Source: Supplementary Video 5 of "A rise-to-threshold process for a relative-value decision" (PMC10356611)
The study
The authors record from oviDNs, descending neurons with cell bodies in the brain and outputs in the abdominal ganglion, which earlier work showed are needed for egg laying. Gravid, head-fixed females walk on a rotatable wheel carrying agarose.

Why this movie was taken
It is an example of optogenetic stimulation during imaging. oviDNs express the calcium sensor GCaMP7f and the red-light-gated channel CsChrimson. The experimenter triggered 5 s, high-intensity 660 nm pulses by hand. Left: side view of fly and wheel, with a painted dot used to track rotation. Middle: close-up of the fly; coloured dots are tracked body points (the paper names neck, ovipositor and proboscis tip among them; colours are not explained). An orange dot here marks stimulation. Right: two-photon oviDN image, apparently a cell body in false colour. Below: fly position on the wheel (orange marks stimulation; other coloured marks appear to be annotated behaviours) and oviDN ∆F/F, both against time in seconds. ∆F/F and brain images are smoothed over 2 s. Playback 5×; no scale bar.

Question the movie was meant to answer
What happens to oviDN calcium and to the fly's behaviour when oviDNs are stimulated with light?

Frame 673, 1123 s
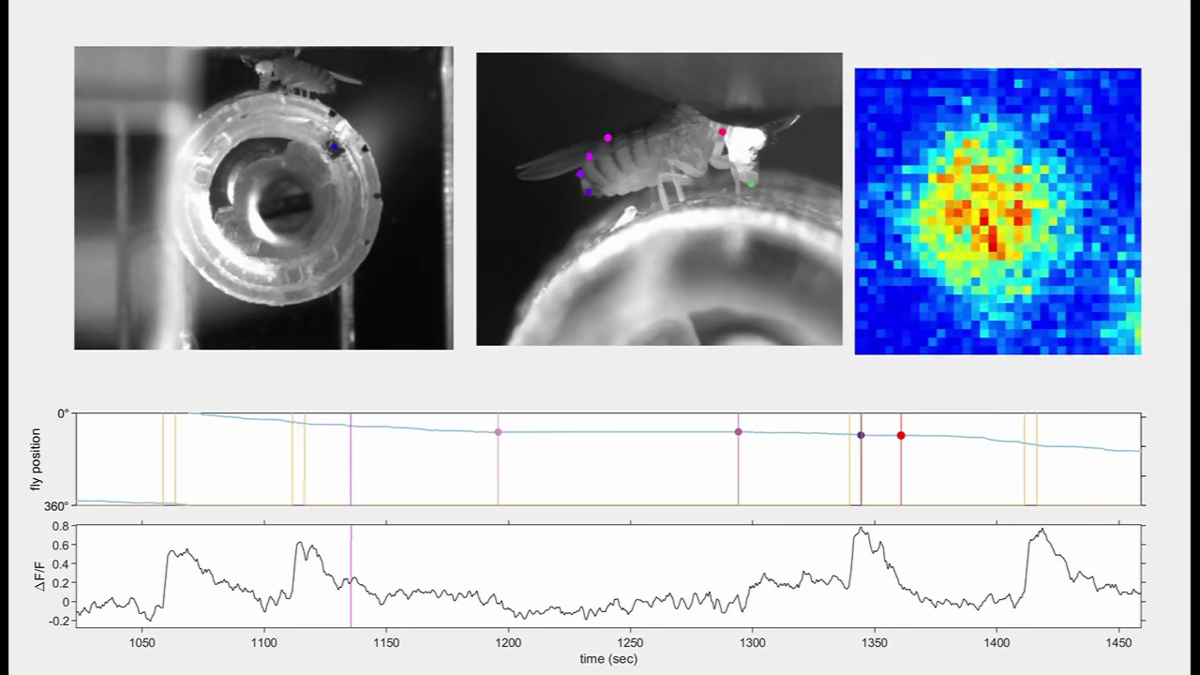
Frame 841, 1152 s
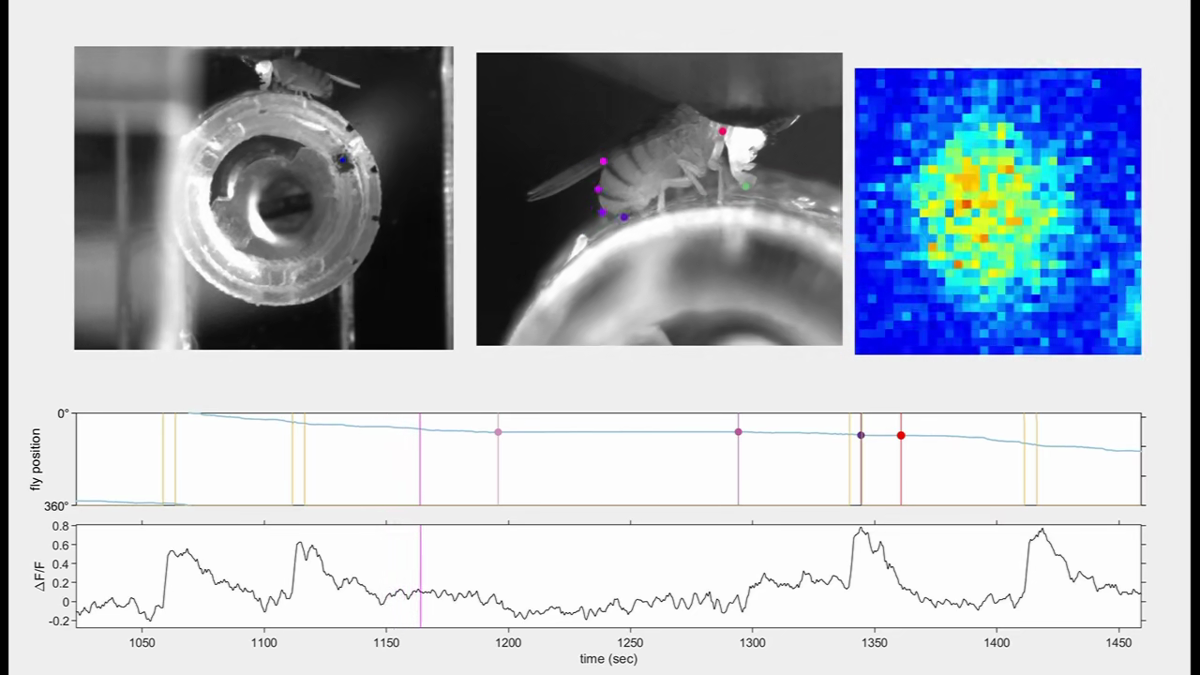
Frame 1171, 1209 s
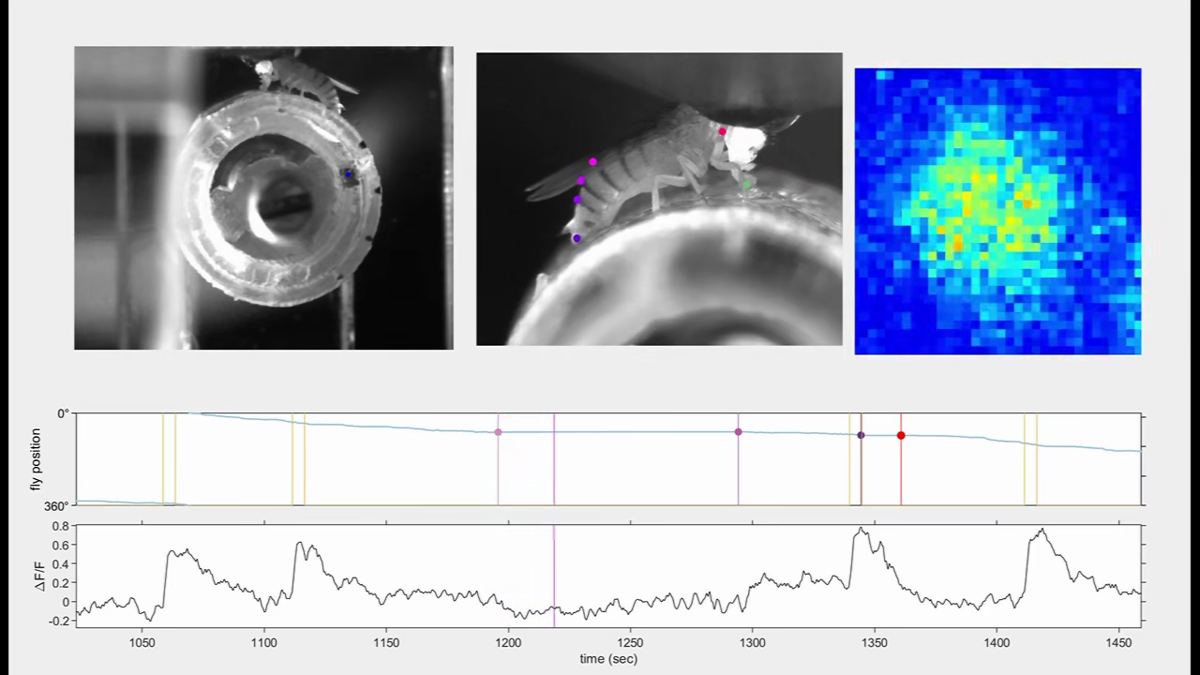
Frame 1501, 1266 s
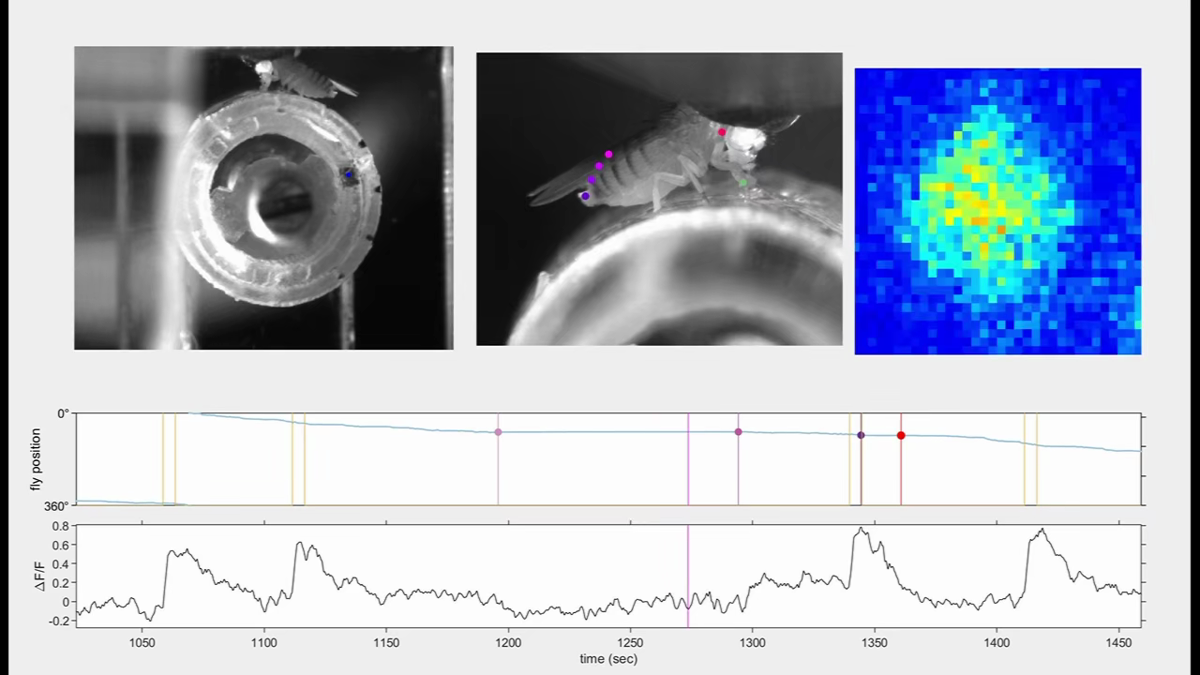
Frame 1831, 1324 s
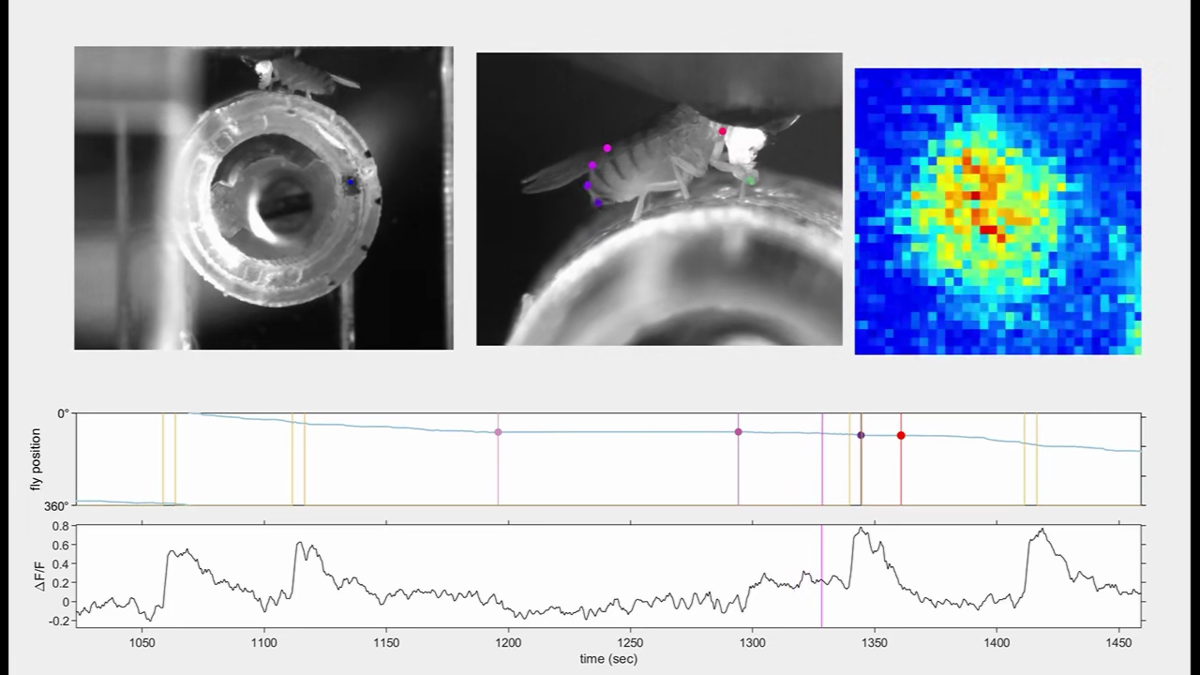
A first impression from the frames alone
OviDN calcium steps down during the presumed ovulation and recovers as the abdomen shortens. Seen: after tens of seconds near ∆F/F 0.1, the trace falls to about -0.1 as walking stops and the abdomen lengthens and exposes pale tissue at its tip. It returns to about zero as the abdomen shortens. The preceding plateau and later recovery argue against a simple tail of the second pulse. Established: abdominal contortion with an extruded ovipositor accompanies ovulation. Inference: the descending neurons may be inhibited while an egg enters the uterus, which would stop a premature laying command.

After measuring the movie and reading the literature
Egg-laying neurons quieten while an egg is ovulated
In 3 of 3 recordings examined, calcium in the neurons that trigger egg laying fell below baseline while the fly ovulated an egg, which the source paper already reports and plots, including this same trace; why it falls is untested.

What cannot be settled comes first. Whether oviDNs are inhibited during ovulation, and whether this prevents early laying, is untested here. The movies also cannot separate ovulation from stopping: in 5 of 5 unstimulated stops outside ovulation calcium fell as well, by 0.03 to 0.27, although two of these lie around or after egg laying, when calcium declines anyway.

The observation itself is right. oviDNs are descending neurons that trigger the egg-laying motor programme. In this movie their ∆F/F sat at 0.07-0.08 from 1145 to 1180 s, averaged -0.11 from 1200 to 1220 s after the ovulation mark at 1195.8 s, and returned to about zero after 1250 s. Meanwhile the neck-to-ovipositor length rose from about 140 to 185 pixels and fell back to about 157, and pale tissue showed at the tip. The second light pulse had decayed long before, and the displayed cell hardly moved, apart from a vertical drift of about half a display pixel.

It repeats: ∆F/F stepped down at ovulation start in 3 of 3 movies and its mean during ovulation was negative in 3 of 3. It is not specific in single traces. Falls as large occur in 19% of other windows in Video 4 and 34% in Video 3, and correlation with abdomen length is weak in both (-0.19, -0.11, against -0.70 here). Video 3 even rebounds shortly after the mark. Lengthening without ovulation gave a clear fall in only 1 of 5 cases.

The paper already has this. Its abstract and Fig. 1 title report the dip. Averages of 43 traces from 8 flies are aligned to ovulation start and longest abdomen, each event is shown, and Fig. 2a left is this very trace, with ovulation marked. A separate average of 29 oviDNa traces from 6 flies dips too before the bend. Imaging labelled eggs shows that elongation is when the egg descends. In those averages speed also falls at ovulation, as in free flies.

The meaning is open. Loss of excitation would look the same as inhibition. The Supplementary Discussion covers only axon-terminal calcium and the main Discussion does not explain the dip. Stimulation without observed prior ovulation gave eggs in 4 of 174 trials, against 28 of 34 after it, so an early command usually yields nothing and the need for a guard is weaker. Uterine sensory neurons reporting egg passage are known, but at expulsion (PMC10244180). My searches found no test of this idea, but matched titles and abstracts only.

Conclusion: a real event, correctly seen, and a headline result of the source paper. Low interest as a new finding.

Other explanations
1. Stopping walking, with ovulation incidental: about 30% as a substantial contributor. For: ∆F/F steps after all 5 unstimulated stops outside ovulation were negative (-0.03 main; -0.25, -0.27, -0.14 Video 4; -0.16 Video 3). Two of these (4447 and 1964 s) fall around or after egg laying, when calcium declines anyway. Against: the only such stop in the main movie gave -0.03 against -0.15 at ovulation; the paper's correlation with speed outside egg laying is weak, though its text says the signal does correlate with locomotion. In the paper's averages speed falls with ovulation too, so those do not separate them either.
2. Brain motion or focus: about 5% as main cause. The paper motion-corrected and averaged ROIs over z planes. Against dismissal: the small centroid drift, and my searches found no calcium-insensitive fluorophore control of the dip.
3. Tail of the second light pulse: about 2%. The decay had settled 40 s earlier; the paper's post-pulse drop in spike rate recovers within about 30 s.
4. Running-mean baseline: about 2%; conclusions held for three ∆F/F methods, including constant F0.
5. Withdrawn excitation rather than inhibition: not distinguishable by calcium.

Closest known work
PMC10356611 (opened; the source): same neurons, same dip, same timing, this trace plotted. It does not attribute the dip to inhibition or to preventing early laying in the parts read; that idea is all that is left as new, and it is untested.
PMC10244180 (opened in passages): egg-laying sequence with a reset phase that includes ovulation; uterine interoceptive neurons signal egg passage at expulsion. Related by reproductive-tract feedback; no oviDN calcium during ovulation in the passages read.
PMC9616500 and PMC10713638 were seen in search only, not opened.

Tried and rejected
Pulse tail: fitted, rejected. Large image shift: not found, small vertical drift remains. Elongation without ovulation: 1 of 5 with a clear fall.
Correction: my first report said other still bouts had no fall. That was wrong. By frame difference, bouts at 4313-4319 s (-0.03 to -0.09), 4411-4436 s (0.20 to 0.10) and 1975-1981 s (0.02 to -0.06) fell, while others were flat or rose. Tracking the wheel's painted dot then showed falls after 5 of 5 unstimulated stops outside ovulation, so stopping is not rejected.
Sliding-window nulls show that single traces cannot prove specificity. Automatic detection of the orange stimulus dot failed and was not used.

